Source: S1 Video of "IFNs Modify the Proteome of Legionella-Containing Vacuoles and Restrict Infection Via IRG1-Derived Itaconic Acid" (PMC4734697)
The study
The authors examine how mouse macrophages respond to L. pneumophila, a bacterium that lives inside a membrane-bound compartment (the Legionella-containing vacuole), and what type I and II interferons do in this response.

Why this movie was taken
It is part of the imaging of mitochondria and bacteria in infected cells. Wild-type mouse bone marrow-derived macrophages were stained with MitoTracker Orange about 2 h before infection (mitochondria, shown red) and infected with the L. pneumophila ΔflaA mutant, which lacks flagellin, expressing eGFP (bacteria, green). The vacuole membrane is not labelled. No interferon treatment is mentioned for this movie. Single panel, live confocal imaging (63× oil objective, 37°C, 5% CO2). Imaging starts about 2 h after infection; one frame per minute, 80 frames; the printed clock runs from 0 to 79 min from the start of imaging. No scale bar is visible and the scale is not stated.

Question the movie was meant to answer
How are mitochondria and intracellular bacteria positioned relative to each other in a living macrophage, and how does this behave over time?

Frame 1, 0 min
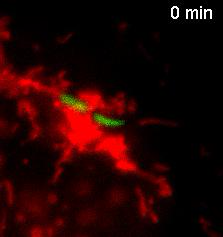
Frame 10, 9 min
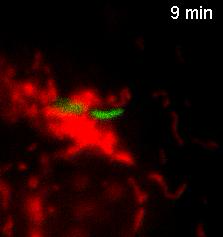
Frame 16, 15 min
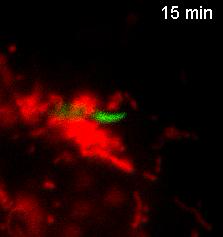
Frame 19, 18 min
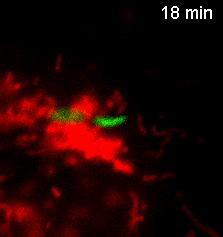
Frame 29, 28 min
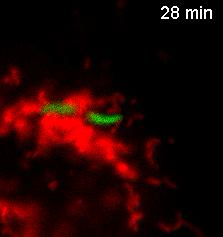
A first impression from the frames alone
A mitochondrial cap stays at the same pole of the inner bacterium for the whole movie. Seen: a dense patch sits beside the inner rod's inner pole at 0 min and is still there at 79 min, when it has become an arc, ring or hook. The rod meanwhile slides by about a rod length and turns through a large angle. The patch lies on the side away from the nucleus, where the perinuclear crowd is thinnest, and it travels with the rod. Inference: this is the best candidate in the movie for a real vacuole-mitochondrion link, more informative than the nuclear flank, where crowding alone is enough. Mitochondria may still exchange within the patch, and all of it may be carried by the same cytoplasmic flow.

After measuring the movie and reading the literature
Mitochondria stay beside one end of a bacterium
In one macrophage a clump of mitochondria stays beside one end of a moving Legionella cell for 79 minutes, but when measured in the same way, neighbouring mitochondria keep their distances just as well, so the movie gives no evidence of a special attachment.

The test that mattered came out against the interpretation. Followed by the same method as its neighbours, the clump of mitochondria at the inner bacterium's pole is no steadier than they are: over the movie, 38% of other nearby mitochondrial signal and 61% of ordinary mitochondrial pairs hold their distances as well or better. Whether the same mitochondria stay, and whether they touch the vacuole, cannot be tested: there is no photoactivation, no vacuole label and no second movie.

What is seen is still real, in one rod of one cell. The clump is nearer to this pole than to the rod's other pole or the outer bacterium in 80 of 80 frames, and 10-16 px from it in 79 of 80. Its centre stays 13.1 +/- 1.3 px from the fitted pole while both move about 37 px. Unmasked and reverse tracking give similar distances with more spread. As the two rods part by about 39 px, the clump stays nearer the inner one.

Two parts of the description need correction. The rod turns by about 50 degrees and the clump does not turn with it: relative to the rod it moves from 44 degrees on the flank to straight ahead. The rod could turn inside its vacuole, so this does not exclude attachment of the vacuole. And the clump is not isolated: signal at least half as bright joins it to the perinuclear crowd in 77 of 80 frames.

My first long comparison made the clump look special, steadier than 94% of pairs, but it compared two trackers. Mean-shift finds the bright blob again in every frame, and seeds from elsewhere fall into it, so it shows that a blob persists, not its members. Movement also correlates with the outer rod's near pole (up to 0.90), almost as well as with the inner pole (up to 0.93), as shared flow would give. Late defocus of the inner rod and overlay distortion of red beneath the rods add uncertainty. I favour crowding and shared cytoplasmic motion (about 70%), with attachment about 15%; both causes are inferred.

The source paper already claims from this movie that single mitochondria stay near bacteria for at least an hour, 'most likely attached' to the vacuole. Its S8 Fig marks a different mitochondrion, beside the outer rod, which I did not test. Fixed-cell images show close apposition. Live tracking in insect cells found no distinct behaviour near the vacuole. Polar tethering of Legionella to its vacuole membrane is published. What remains new is a measured case and a negative test, for one patch.

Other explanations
1. Real vacuole-mitochondrion or vacuole-ER-mitochondrion attachment near the pole: about 15%. For: 79 min persistence; nearer to this pole in 80 of 80 frames; fixed-cell structured illumination shows mitochondria touching SidC-labelled vacuoles. Against: no steadier than neighbours with the same tracker; slides from flank to front; about 13 px is roughly 1 um if the unlabelled S8 bar is 5 um (inference), too coarse to show contact. A bacterium may rotate inside its unlabelled vacuole, so lack of co-rotation does not exclude attachment of the vacuole.
2. Exchange of mitochondria through a favoured niche, so that the blob persists but its members change: about 12%. For: shape changes from blob to arc to ring/hook; the blob is steadier by mean-shift (1.25) than its flow-followed material (2.84), though flow error gives the same. Not separable without photoactivation.
3. Overlay, saturation or tracker artefact: about 3%. Red under rods is distorted, but unmasked and reverse tracks agree.

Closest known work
Nearest: PMC4734697 (source; passages read; Figs 7, 9 and S8 seen): same movie and same claim of lingering mitochondria likely attached to the vacuole. Left as new: only the measurement of a different patch, and a like-for-like test that does not support special holding of that patch.
PMC3640039 (opened by passage): live Drosophila S2 cells; no significant accumulation near the vacuole and no distinct motility near it, with a small directional bias for wild type against dotA-. Agrees with the negative test; host cell differs and sequences last minutes.
PMC8510526 (opened by passage): the L. pneumophila pole is tethered to the inside of the vacuole membrane in up to half of bacteria. Makes a polar site plausible; the passages read do not report mitochondria held there.
PMC10117887 (opened by passage): review of contact sites; mitochondria passages returned concern host contacts.
PMC13354802 (opened by passage): RidL, Drp1 and fragmentation; no polar patch in passages read.
PMC8820735 (abstract only): says vacuole-mitochondrion association is long documented.

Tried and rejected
A green threshold merged the rods in six frames (9, 11, 12, 13, 15, 16, zero-based), so a two-capsule fit replaced it. Mean-shift tracks from the cluster tip and outer tuft slid to other blobs. A mean-shift control for other blobs failed: 25 seeds collapsed onto a few attractors, and the 20-min pair SDs of about 13 px measure convergence. The seed at (118,104) fell into the patch, so mean-shift cannot show identity. The first long comparison (mean-shift patch against flow-tracked pairs, 94%) mixed two trackers; run like for like the advantage vanished. Searches for a mitochondrial clump held at one bacterial pole found no direct report.

